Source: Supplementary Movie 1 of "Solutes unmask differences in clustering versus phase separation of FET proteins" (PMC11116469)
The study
The authors use purified FET-family proteins (FUS, EWSR1, TAF15) in test-tube solutions, with no cells present, and ask how the anion in the buffer, glutamate or chloride, affects protein association and phase separation.

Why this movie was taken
It is a raw video from nanoparticle tracking analysis (NTA) of 0.25 µM FUS-SNAP (FUS with a SNAP tag) in glutamate buffer (100 mM potassium glutamate in the paper's NTA work), a concentration below that needed for phase separation. A 488 nm laser crosses the sample chamber and a camera on a 20x microscope records scattered light in greyscale; no fluorescent marker is described for NTA. Bright signal is light scattered by particles in suspension. Software tracks particles one by one and uses their Brownian motion to estimate size and number; the method covers about 20 nm to 1 µm. Single panel. The camera runs at 30 frames per second; recording was about 6 min after sample preparation and equilibration. No clock or scale bar is visible.

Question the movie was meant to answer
Are there light-scattering particles in this solution, and if so, how many are there and how do they move?

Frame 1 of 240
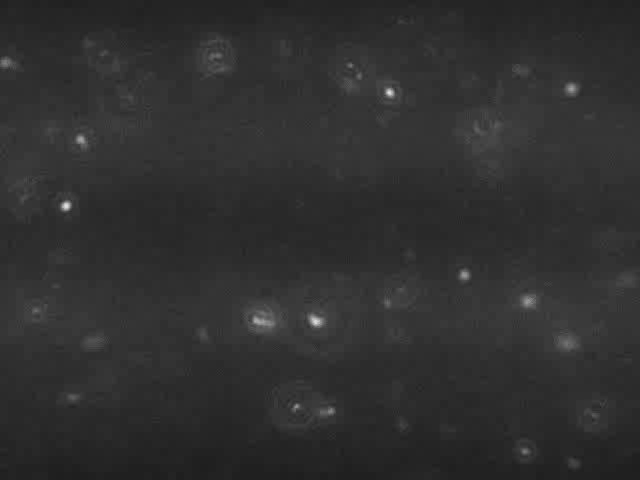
FUS molecules in this cell-free solution appear to be partly gathered into assemblies, although the protein is below the concentration at which it phase separates. FUS has a disordered, tyrosine-rich low-complexity domain and arginine-rich RGG regions. In other work, weak multivalent contacts between these, including tyrosine-arginine contacts, drive self-association, and small clusters have been found below the phase-separation threshold. Glutamate, a major anion inside many cells, may favour these contacts more than chloride does; the experiment asks whether particles exist here and how many.

A lone FUS-SNAP molecule, only nanometres across, scatters far too little light to appear, so each discrete spot must be something much larger, probably many molecules together. Roughly a dozen compact bright scatterers and at least as many dim or ringed ones are scattered across the field, well separated from one another. Their unequal brightness fits a mixed-size population, but depth in the beam also contributes: the rings are defocus, not shells or droplet outlines. Close pairs may be separate particles overlapping in projection, not fusing ones.

Dissolved FUS probably surrounds them unseen. One frame cannot show Brownian motion, and without a protein-free buffer control, some spots could be contaminants.

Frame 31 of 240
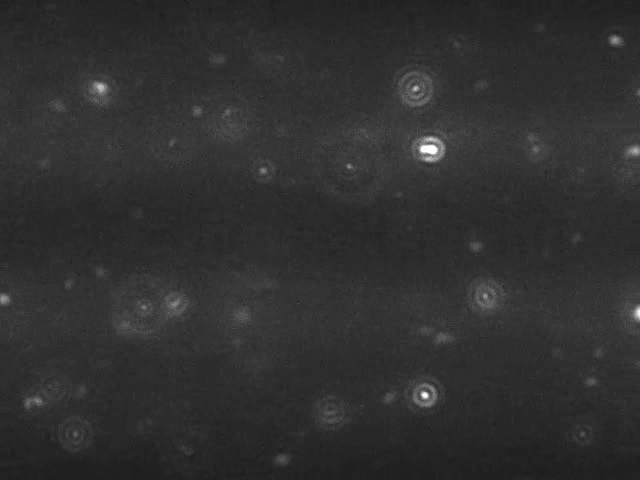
The FUS-SNAP sample is being carried bodily through the beam: compact and ringed scatterers alike move the same way, to the left, covering about two-fifths of the field in this one second. That shared drift is bulk flow, pumped or thermal, and must be subtracted before sizing. Particles leaving on the left and arriving on the right, including the brightest so far, reflect transport, not assemblies dissolving or forming.

Smaller changes in spacing between neighbours ride on the drift, as Brownian motion would produce, though different flow speeds at different depths could contribute. In the lower field, a compact particle overtakes a ringed one, overlaps it and emerges on the other side, so that encounter was a crossing in projection, not fusion.

The particles persist as discrete objects through many frames, and no merging or growth is evident. The brightest could be a larger FUS assembly, a contaminant, or an ordinary particle well placed in the beam; brightness alone does not say which, and its changing elongated core does not establish its shape.

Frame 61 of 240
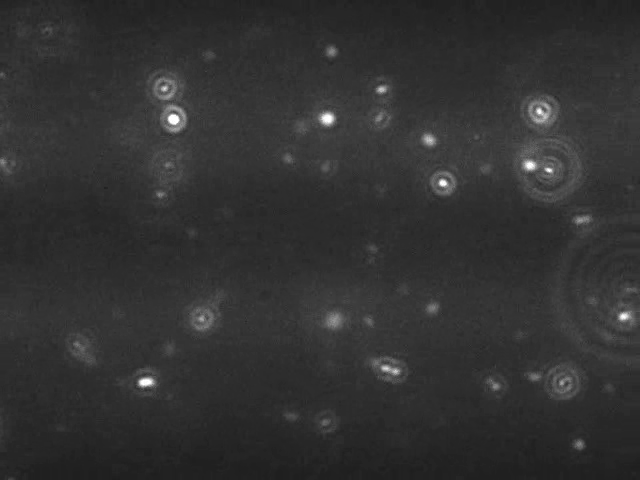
The FUS-SNAP scatterers are jostling independently while the solution carries them along, which strengthens the case for Brownian motion. Drift continues at about the same rate, with most particles crossing 40-45% of the field in this second. Across that flow, the brightest particle and its ringed neighbour move closer, apart and closer again, ending at about half their starting separation. Smooth shear would not readily produce such reversals; random solvent collisions probably do.

The brightest particle's core goes from elongated to round, briefly elongated, then round again, and others look two-lobed for a moment. This is better explained by movement during image capture than by assemblies pairing or changing shape.

More strong scatterers arrive from upstream, so the suspension is patchy and counts need averaging over many frames. The huge ring system entering is probably a strong scatterer far from focus, not a giant droplet. A compact particle overlapping a ringed one remains distinct, and no fusion or growth is evident.

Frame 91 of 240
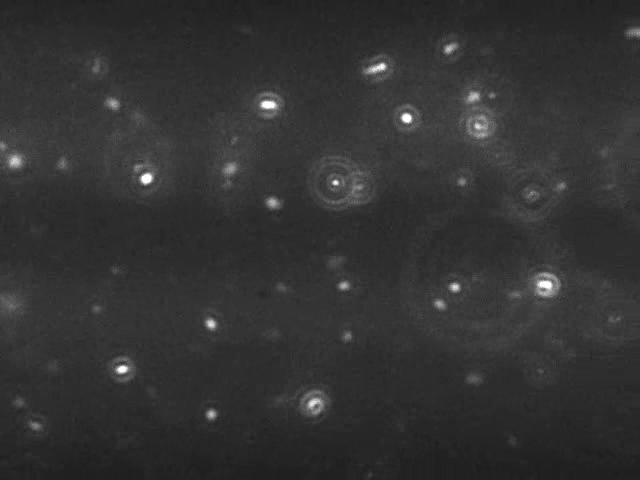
The suspension is probably flowing at different speeds at different depths. Most FUS-SNAP scatterers advance 40-47% of the field in this second, while the source of the huge ring system covers only about a quarter. A strongly ringed particle above it covers about a third, and the compact one that overlapped it pulls well ahead, so that pair was separate. In pressure-driven flow, liquid near a wall lags, which could explain this. Subtracting one common drift could therefore mistake flow differences for diffusion and underestimate particle size.

Ring patterns also change in transit. Another ringed particle becomes compact, probably by moving toward focus, while the huge rings fade, more likely through greater defocus or weaker illumination than through an assembly dissolving.

A bright particle and its ringed neighbour leave downstream close together but still distinct, and two ringed particles now overlap with separate centres. No fusion or growth is evident; scatterers remain plentiful, but their FUS content is still inferred.

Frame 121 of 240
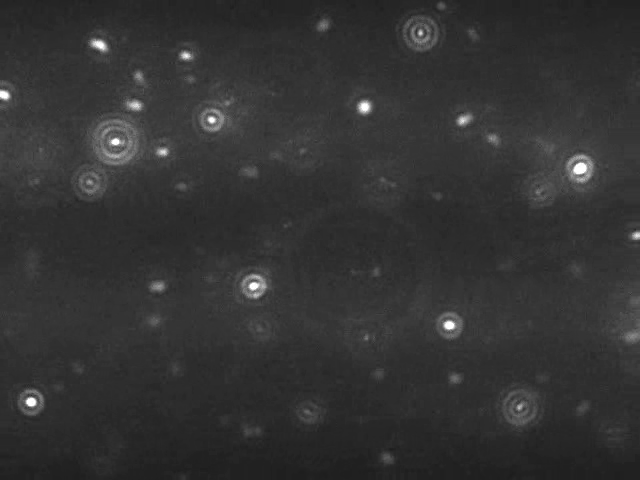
The two overlapping FUS-SNAP scatterers pass each other and separate, so their meeting was a crossing in projection, not coalescence. The smaller ringed one starts just upstream, slips across the lower side of its larger-ringed neighbour and ends downstream of it, with nearly twice the starting gap between their centres. It advances about 42% of the field against 34% for the neighbour. That lag fits the depth-dependent flow proposed earlier, though Brownian motion probably adds to the separation, especially across the flow. Binding may be possible, but this overlap gave no sign of it.

Most of the bright particles still advance 42-45%, and new ones arrive from upstream at a similar density. The population therefore looks steady over this second, with no visible growth. One particle becomes two-lobed, then single again, while another blurs and sharpens; movement during capture and depth changes explain these better than splitting or reassembly. Whether the scatterers are FUS assemblies still rests on a buffer control.

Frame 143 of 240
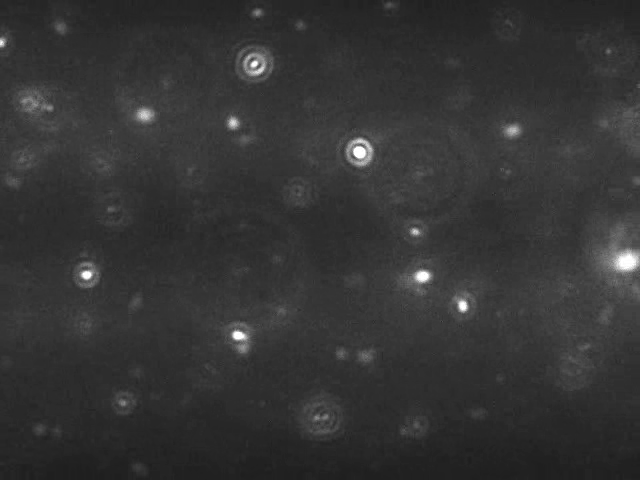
The flow carrying the FUS-SNAP sample appears layered, and the brightest scatterer shows this directly. It enters a faint, wide ring system, looks as if it sits at its centre, then pulls out ahead. It crosses about a third of the field in this 0.7 s, while the rings move roughly half as fast, so they come from a separate, strongly defocused particle. A second huge ring system lags similarly, strengthening the link between depth and speed.

Two compact scatterers that arrive nearly touching draw apart within a third of a second, the leading one dimming. Diffusion and unequal flow could both contribute, and nothing suggests lasting binding. Elsewhere, a dim particle travels beside a bright one and ends almost touching it. Contact or projection cannot yet be told apart.

A very bright scatterer arrives upstream with a diffuse glow, perhaps a large FUS assembly or a contaminant; the glow is probably stray or out-of-focus light, not a protein cloud. Growth and fusion remain undetected.

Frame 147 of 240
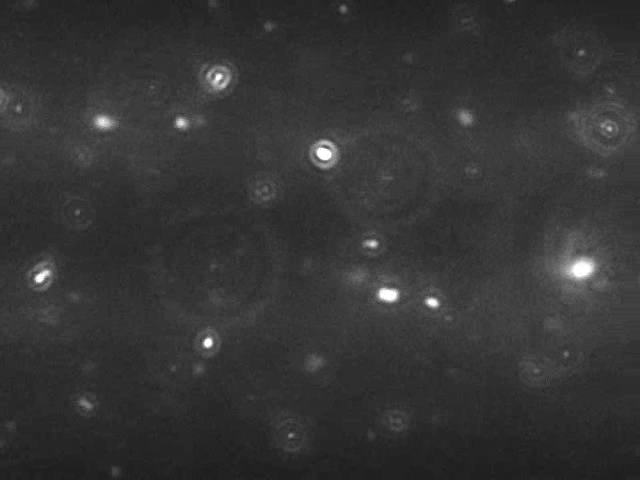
Brownian motion dominates the differences between neighbouring particles over this 0.13 s, because all are still carried downstream, mostly by 5-7% of the field, while their cross-flow steps vary in size and direction. Two bright particles in mid-field show it best: they close in, then draw apart again without touching, as random solvent collisions would produce. In the lower field, the dim particle almost touching a bright one now sits about twice as far away, so their closeness was no lasting bond.

Two dim particles converge into a single blurred spot. That could be projection or contact, and they must separate again before fusion can be excluded.

The wide ring system behind the brightest mid-field particle keeps pace with it here. Random steps alone can shift each particle by more than 1% of the field in so short a time, enough to hide a lag, so this interval neither supports nor weakens layered flow. The glow around the newly arrived, very bright scatterer travels with it, so it is probably that particle's own scattered light, but its FUS content remains inferred.

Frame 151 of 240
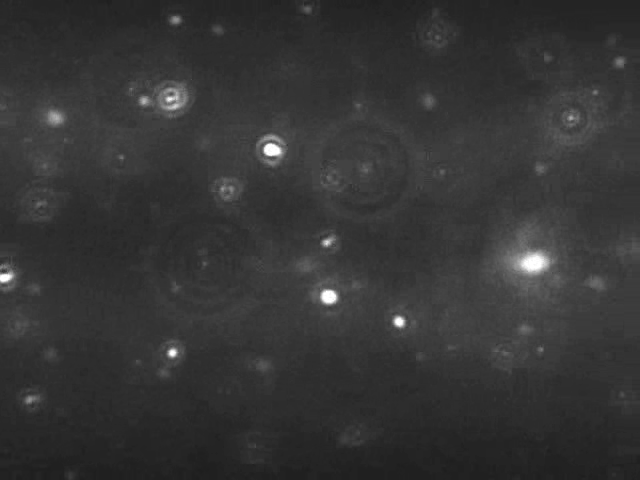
Brownian steps separate neighbouring FUS-SNAP scatterers while the flow carries them all on. Near the upper left, a ringed particle and a compact one step across the flow in opposite directions, more than halving their separation. The two bright mid-field particles instead move apart, widening their gap by about three-quarters. Bulk transport alone would not easily give such opposing steps between neighbours.

In this 0.13 s most compact scatterers advance 5-9% of the field, while the sources of the two huge ring systems manage only about 3% and 2%. That is what slower liquid at their depths would give, but random steps of more than 1% make so brief a lag suggestive only. A smaller ringed particle becomes distinct inside one of these ring systems and pulls ahead of its centre, so two particles overlapped there, probably at different depths.

The upper-left pair is close but still resolved, so binding is unproven. The brightest mid-field particle looks two-lobed only briefly, which fits motion blur better than dimerisation.

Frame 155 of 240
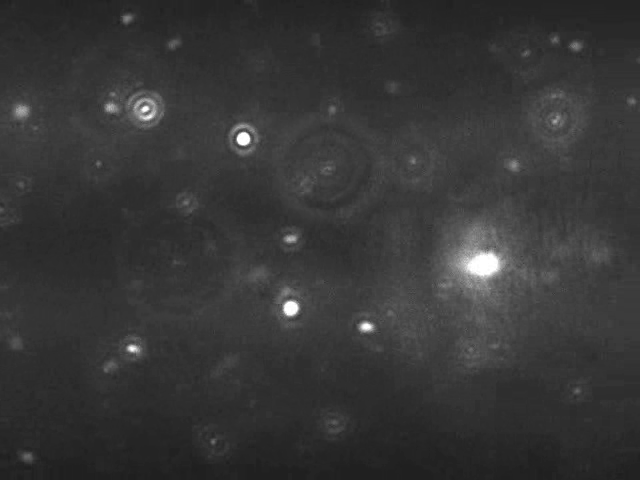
The brightest FUS-SNAP scatterer briefly returns much less light, then flares, while its neighbours show no matching dip, so the cause lies in that particle or its place in the beam. Its core keeps the same tilt throughout, so the frames give no direct sign of an irregular assembly turning over; depth changes or interference between light from several scatterers are also possible. Its brighter, wider glow at the end is no evidence of growth.

The close upper-left pair moves apart by about a third, which argues against lasting binding. The bright mid-field particle upstream of them steps the opposite way across the flow, as Brownian motion predicts. In the lower field, the two dim particles that had blurred into one spot appear as two again, so their overlap was probably a crossing rather than fusion.

One huge ring system now advances about 6% of the field, matching many compact particles, and gains on the smaller ringed one that had outrun it. A ringed particle upstream manages only about 2%. Depth-dependent flow remains plausible, but only longer tracks can separate it from random steps.

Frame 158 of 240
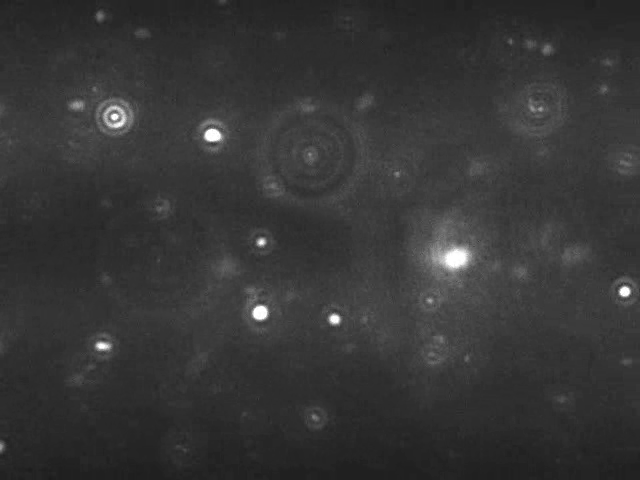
Random solvent collisions are probably displacing individual scatterers by amounts comparable to the flow over this 0.1 s. Compact particles drift about 4-6% of the field, but the central huge ring system's source covers under 3% while stepping almost as far across the flow. Its lag therefore cannot be assigned to slow liquid, and the bright ringed particle at upper left keeps pace with compact ones, so defocus alone does not predict speed.

Several bright particles stretch within a single exposure, in different directions, then become compact or change orientation. That is better explained by independent movement during capture than by shape change, though tumbling of irregular assemblies could contribute.

A dim scatterer approaches a bright mid-field one, then moves off to well beyond its starting distance, and the upper-left pair also closes slightly before separating. Neither encounter shows lasting binding. The brightest scatterer's core and glow shrink back from the flare, supporting a fluctuation in scattering rather than growth. Another bright particle arrives from upstream, but FUS content remains unproven.

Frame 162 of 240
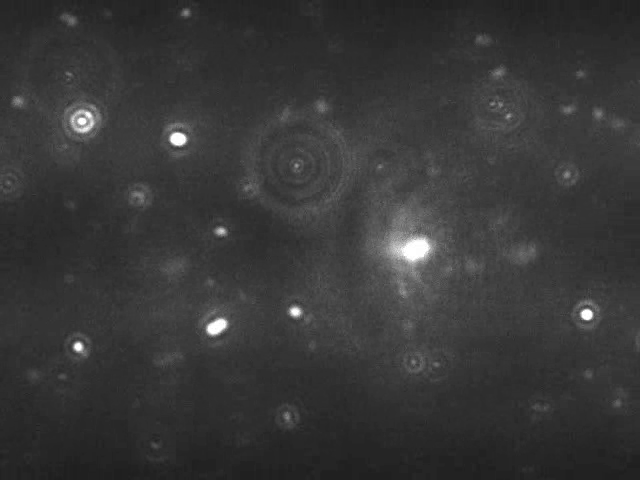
Brownian motion is still scattering the particles across the flow. The compact bright ones are carried about 4-7% of the field in this 0.13 s, but two mid-field ones step in opposite directions, widening their gap by a third. The bright particle near the upstream edge gives the clearest evidence on shape: it smears into a streak along the diagonal it is travelling, then becomes a single compact spot again. Motion during exposure explains that better than pairing or deformation.

The brightest scatterer flares, dims over two frames and recovers without a matching dip in its neighbours. Its core stays tilted the same way through every change, so tumbling of an irregular assembly is not directly supported, and depth changes or interference remain open. Repeated fluctuation argues against steady growth.

The central huge ring system's source again lags, at about 2%, making slower liquid at its depth more plausible; the other keeps pace at about 6%, so heavy defocus alone does not mark slow flow. Two ringed particles below the brightest one draw closer by about a third but keep separate centres, so binding is unproven.

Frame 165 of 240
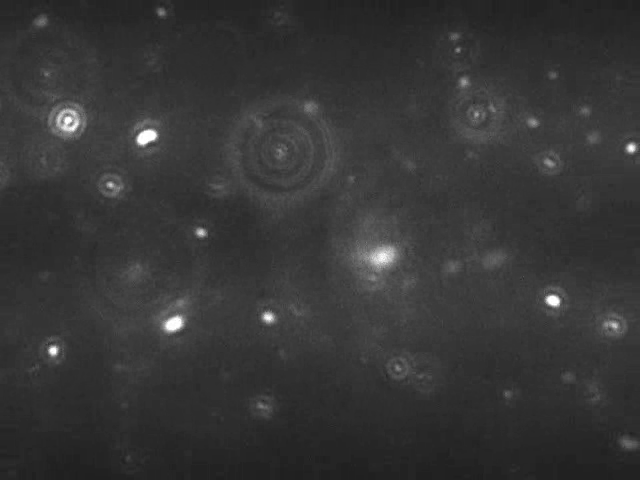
The FUS-SNAP scatterers keep diffusing within the flow, and the two ringed particles that had drawn closer below the brightest one now part by about a quarter, so their approach was no lasting bond.

The central huge ring system's source advances only about 2.6% of the field in this 0.1 s, against 3-7% for compact particles. This is its third successive interval of lagging; random steps alone should tend to average out, so slower liquid at its depth is more likely. It also moves almost as far across the flow, so Brownian motion still matters. The bright ringed particle at upper left, which kept pace earlier, now manages only about 2%, so one short interval cannot place a particle in a flow layer.

The brightest scatterer dims sharply, partly recovers and dims again within these three frames, without matching dips in its neighbours. Such rapid reversals do not fit an assembly coming apart; a change in depth or in how its light interferes is possible, while its unchanged core tilt gives tumbling no direct support. A bright upstream particle stretches along its diagonal path, then rounds up, consistent with motion blur. New scatterers enter from upstream; no fusion or growth is evident.

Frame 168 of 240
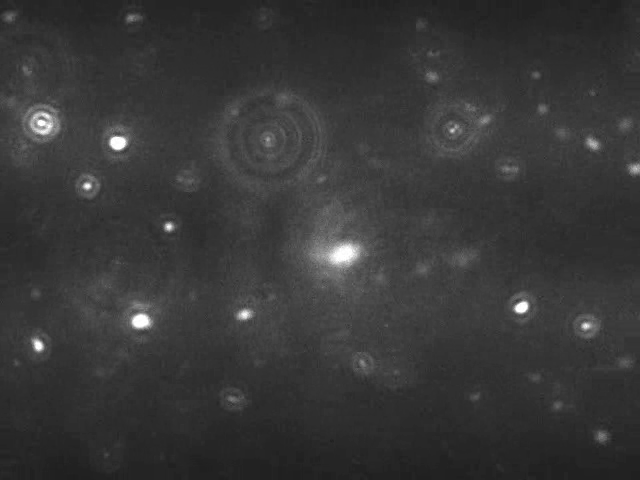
Differential transport and Brownian motion still separate the FUS-SNAP scatterers. The central huge ring system's source advances only 2% of the field in this 0.1 s, a fourth successive lag. Most compact particles cover 4-6%, and two dim scatterers overlapping its rim slip downstream relative to its centre, so they are separate particles, probably at another depth. Slower liquid there is more likely, although a compact particle at lower left is almost as slow, so any single interval remains ambiguous.

The two huge-ring sources step in opposite directions across the flow, by about 2% of the field each, as random collisions would produce. Below the brightest scatterer, the two ringed particles part, then partly close again, showing no lasting bond.

The brightest scatterer dims and recovers again with its core tilted as before, so this is a fluctuation in the light it returns, not growth, and its cause is still open. A compact particle now overlaps the rings of the other huge system; contact cannot yet be judged. No fusion is evident.

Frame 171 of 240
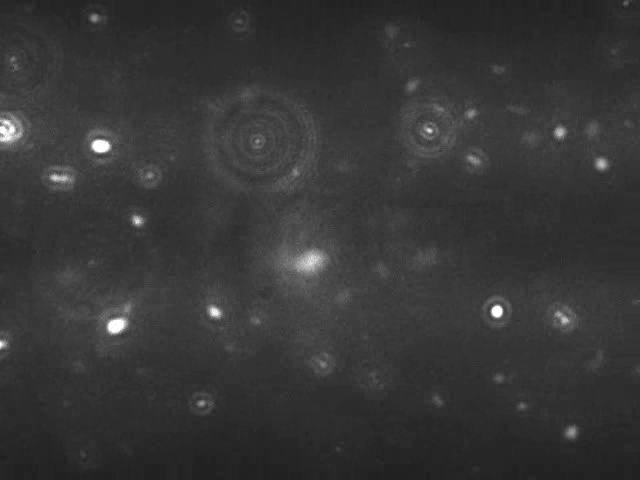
The layered-flow reading gains support: the central huge ring system's source advances under 2% of the field in this 0.1 s, a fifth successive lag, against roughly 3-6% for most compact scatterers. A dim particle behind it catches up and now overlaps its rings, which fits slower liquid at the ring source's depth.

The compact scatterer that overlapped the other huge ring system's rim falls behind and clears it, their separation growing by about a third, so it was not bound there. Below the brightest scatterer, the two ringed particles close briefly, then part to half again their starting distance, as diffusion and unequal flow would allow.

A ringed particle near the downstream edge stretches, rounds up, then stretches along its path. Its rings lengthen with its core, so this is motion during exposure, not deformation.

The brightest scatterer ends dimmer while its bright neighbours do not, so the change is its own, perhaps a shift in depth or in how its light interferes; disassembly is not shown. No fusion is evident.

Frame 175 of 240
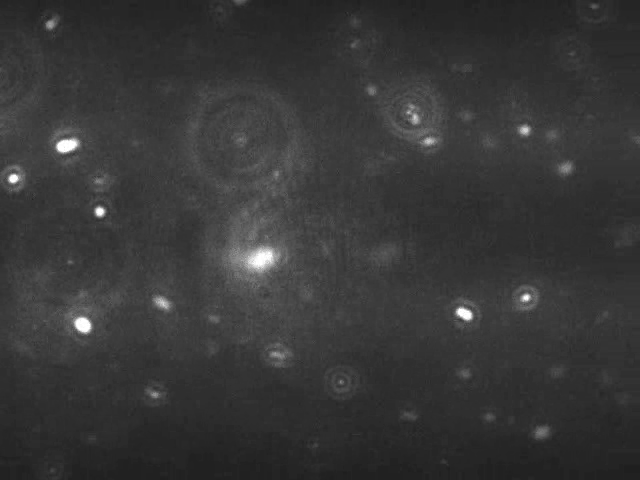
Slower liquid at some depths remains the best explanation for the huge-ring systems: in this 0.13 s the central one advances 2.7% of the field, its sixth successive lag, and the upstream one about 2.8%, against 5-8% for most compact scatterers. Brownian motion adds to this, because the upstream source steps across the flow almost as far as along it.

Two scatterers catch up with that upstream system. One now lies over its lower rim, while a dimmer one slips in toward the centre, where the core becomes several-lobed. This is probably superposition of particles at different depths; until they separate, contact cannot be excluded.

At left, a compact particle and a ringed one close by about a third but keep separate centres. The compact one lengthens in changing directions, then ends round and sharp, favouring motion blur or tumbling over lasting deformation.

The brightest scatterer dims, recovers, dims and flares in successive frames, so its brighter finish is fluctuation rather than growth. No fusion is evident.

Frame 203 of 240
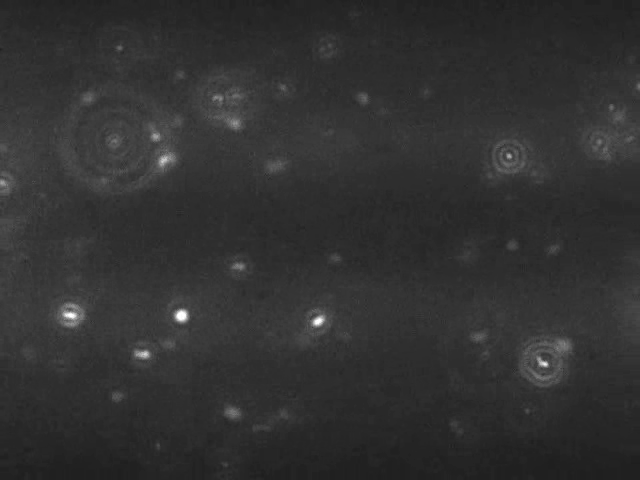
The liquid carrying the FUS-SNAP scatterers is flowing at different speeds at different depths, and this longer window (about 0.9 s) makes that hard to attribute to random steps. The central huge ring system's source advances 20% of the field and the upstream one 30%; three less defocused ringed particles cover 31-33% and most compact ones 44-48%. In slow viscous flow such small particles move with the liquid, so the lags point to its local speed more than to assembly size.

The compact particle over the upstream system's lower rim pulls ahead and reaches the central system's rim, so it was not bound. A second scatterer probably emerges from the upstream core too, but the core ends two-lobed, leaving contact there unresolved.

The brightest scatterer leaves downstream at least as fast as the compact particles. Its glow brightens and dims in step with its core, which supports stray light from that particle rather than a protein haze. It leaves about half as bright as it arrived, which a shift in depth could cause, so dissolution is not shown. Over its passage its squared random steps are roughly half those of other bright particles, so it may be about twice their hydrodynamic size. No fusion or growth is evident.

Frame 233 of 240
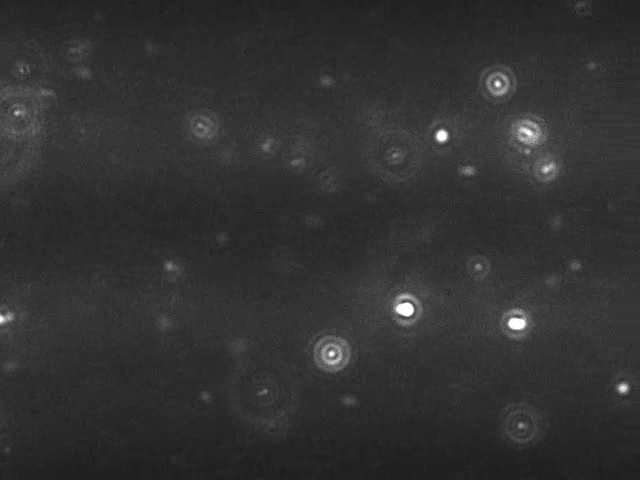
The suspension keeps flowing at unequal speeds. Over this second a compact FUS-SNAP scatterer covers about 49% of the field, but the strongly ringed one in the lower field covers only 33%, so a very bright newcomer behind it closes their gap by about a third. Part of that could be chance, since random steps alone spread particles by about 4% of the field in a second. The upstream huge ring system's source advances about 32%. A ringed particle in the upper field covers 48%, so rings alone do not mark slow liquid; particles on opposite sides of focus could look alike yet sit in different flow layers.

The upstream system's two-lobed core becomes single, and a dimmer particle separates above it. That favours superposition over binding, although this particle's identity with the second lobe is uncertain. A compact and a ringed newcomer start nearly touching, then more than double their spacing.

The very bright arrivals are carried in, not grown locally. The one behind the lower ringed particle jostles as much as dimmer ones, so its brightness need not mean large size; place in the beam may matter more. Particles remain plentiful but patchily distributed, and no fusion is evident. Their FUS content still needs the buffer control.

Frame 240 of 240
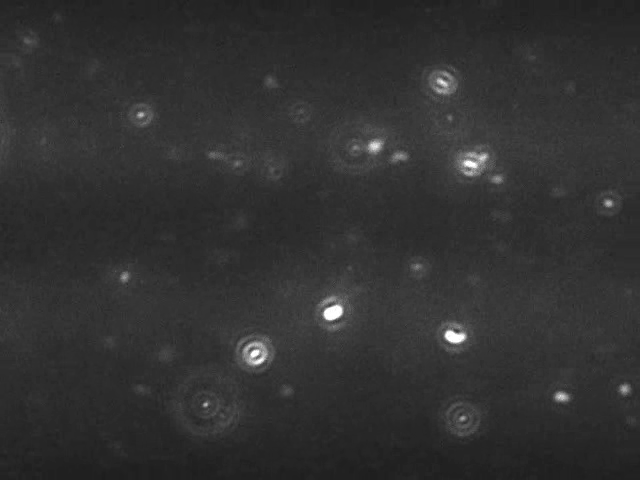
The FUS-SNAP suspension ends as a steadily flowing population of separate, jostling scatterers. In this 0.23 s most advance 8-12% of the field, but the upper huge ring system's source covers under 7%, consistent with slower liquid at its depth. The strongly ringed particle in the lower field now covers 12%, as fast as the very bright one behind it, so the gap that had been closing holds steady; random steps or a depth change could explain the difference.

A bright compact particle more than halves its distance to that upper ring source and dims, but their centres remain distinct. Nearby, two or three scatterers crowd into one overlapping group, and the recording ends before contact can be excluded. The very bright cores round up and stretch again, favouring motion blur over pairing.

Light-scattering particles are thus plentiful below the phase-separation threshold, with no demonstrated fusion or growth over eight seconds. Their sizes need flow-corrected tracks, and their FUS identity needs the buffer control.

